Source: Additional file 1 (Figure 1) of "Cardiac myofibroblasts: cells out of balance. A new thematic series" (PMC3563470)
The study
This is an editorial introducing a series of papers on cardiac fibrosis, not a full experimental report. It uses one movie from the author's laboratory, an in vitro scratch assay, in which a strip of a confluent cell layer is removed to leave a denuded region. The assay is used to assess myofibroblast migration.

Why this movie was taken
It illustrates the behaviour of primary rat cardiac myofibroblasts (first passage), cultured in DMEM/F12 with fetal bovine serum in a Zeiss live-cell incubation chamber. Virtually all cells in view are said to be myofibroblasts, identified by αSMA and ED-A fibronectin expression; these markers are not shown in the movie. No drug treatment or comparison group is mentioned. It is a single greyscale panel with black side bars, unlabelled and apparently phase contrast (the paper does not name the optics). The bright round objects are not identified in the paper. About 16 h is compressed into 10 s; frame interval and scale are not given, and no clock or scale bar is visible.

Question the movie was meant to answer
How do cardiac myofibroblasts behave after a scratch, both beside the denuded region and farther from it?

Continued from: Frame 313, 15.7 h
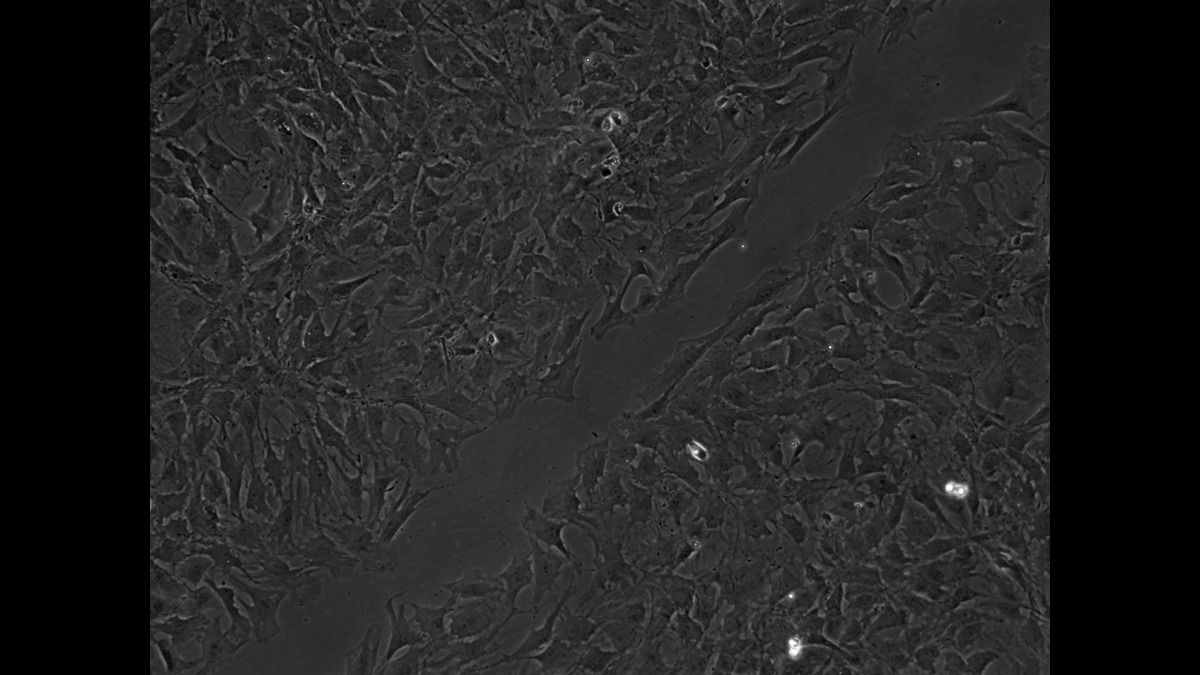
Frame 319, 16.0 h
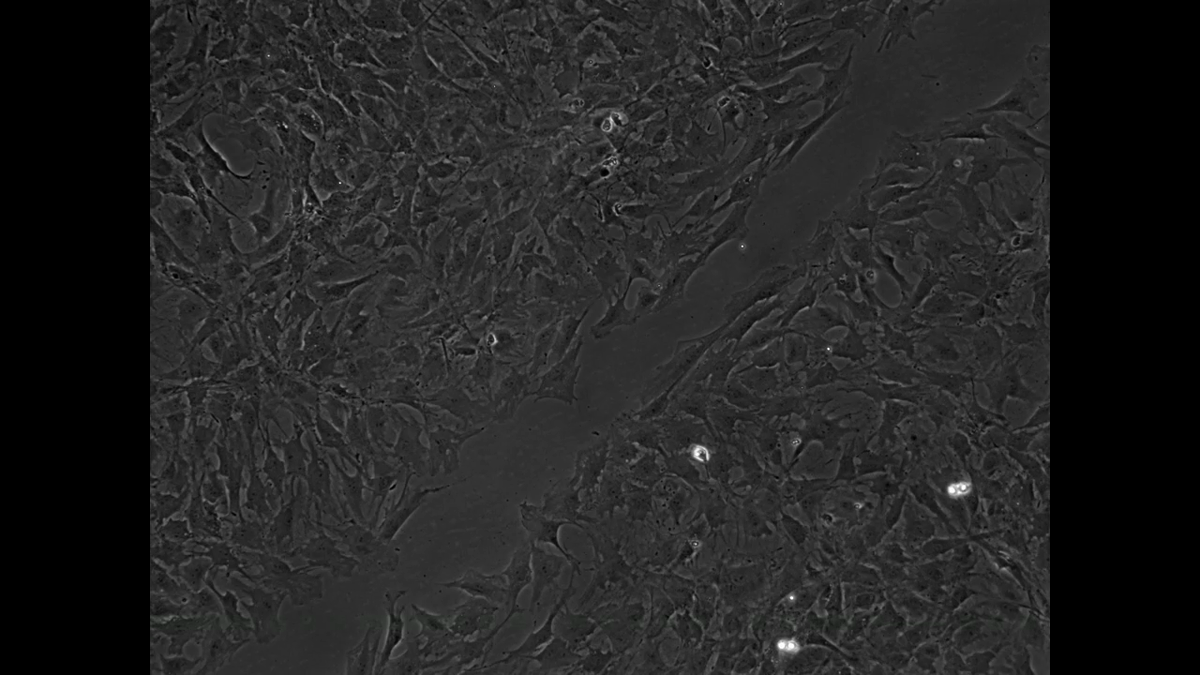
The myofibroblasts end the recording still trading protrusion against contraction, with the wound narrowed but open. On the lower margin, several edge cells have drawn into darker, angular or spindle shapes with concave sides, one beside the smooth opening behind the edge, probably as myosin II tension rises between fixed adhesions. Deep in the upper sheet, a cell has tightened into a curved arm around a widening clear space, so cells far from the wound pull their contacts apart too. In contrast, the likely daughters on the upper margin have flattened further and their opening has shrunk, consistent with continued re-spreading.

The compact cell near the lower edge is rounder again, so its lens shape was not lasting attachment, as I had suggested it might be. The other two bright bodies turn as joined pairs without spreading, which fits weak adhesion; their viability remains unknown.

Over 16 h, cells beside and behind the wound divided and reshaped. Single advances were often reversed, but together they closed about three-quarters of the open area.

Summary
Cardiac myofibroblasts repopulated this scratch by repeatedly spreading, gripping and pulling, while division added cells. In the first 0.6 h the cord-like wound margins flattened and extended thin lamellae, probably by Rac- and Arp2/3-driven actin assembly. From 1.5 h, separate leading cells stretched into the gap. Some lost their tails around 6–7 h, as rear adhesions probably yielded to myosin II tension, and others withdrew.

Single steps were often reversed, but the margins advanced throughout. The open area fell to about 78% of its starting value by 2.1 h, half by 7.2 h, 40% by 9.7 h and about a quarter by 16.0 h, so closure was substantial but incomplete. Specks fixed to the dish in open space at 0.0 h lie under cells by 9.7 h.

Rounding, two-lobed and re-spreading sequences support division at or just behind the edge (5.1–5.7, 6.3–7.2, 13.0–13.9, 13.9–15.7 h) and deeper (3.0–3.6, 7.6–8.5, 8.5–9.1 h).

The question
The movie answers this partly. Beside the wound, myofibroblasts spread, migrate into free space, retract and divide. Cells lead as separate tips, but net movement toward the gap extends behind them: it is strongest next to the edge, weaker a few cells back, and absent beyond about 0.7 of the starting gap width. Farther away, cells also divide, contract, change shape and open or close gaps between neighbours, so they are not quiescent, but they do not drift collectively toward the wound. The broad, disc-like cell in the lower sheet, for example, stays in place from 0.0 to 5.7 h.

Individual cells were not followed throughout, and scale, markers and an unwounded control are missing. Migration speed in real units, the contribution of division, and whether the scratch caused the distant activity remain open. Corneal myofibroblasts adhere more strongly and migrate more slowly than their fibroblasts (PMC9355510), but with no fibroblast comparison this movie cannot test that.

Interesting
First, closure decelerates. The gap loses roughly 11% of its starting area per hour up to 2.1 h, 5% per hour to 9.7 h and 2.5% per hour after that. The rim flattens with little closure in the first 0.3 h (about 4%), so the early gain comes mostly from lamellae extended afterwards. Early closure could therefore overstate cell-body migration. I am moderately sure. Nuclear tracking with edge measurements, with and without a division blocker that does not itself slow migration, would separate spreading, migration and proliferation.

Second, edge cells become increasingly parallel to the gap, clearly from 9.7 h to the end, while cells deeper in the sheets do not, and smooth openings appear behind the edge. Closure slows over the same hours. Tension along the margin may compete with forward protrusion. The alignment is clear; the cause is a guess. Traction-force imaging, laser cutting of edge cells and mild myosin II inhibition would test it.

Third, three compact bright cells in the lower sheet are present from the start and never spread, although other dividing cells flatten within about an hour. Two become paired bodies (by about 10.3 and 13.9 h). This could be delayed division with poor re-adhesion, or death. I am unsure which. A chromatin reporter, a caspase or membrane-integrity dye, and active-integrin staining would distinguish them.

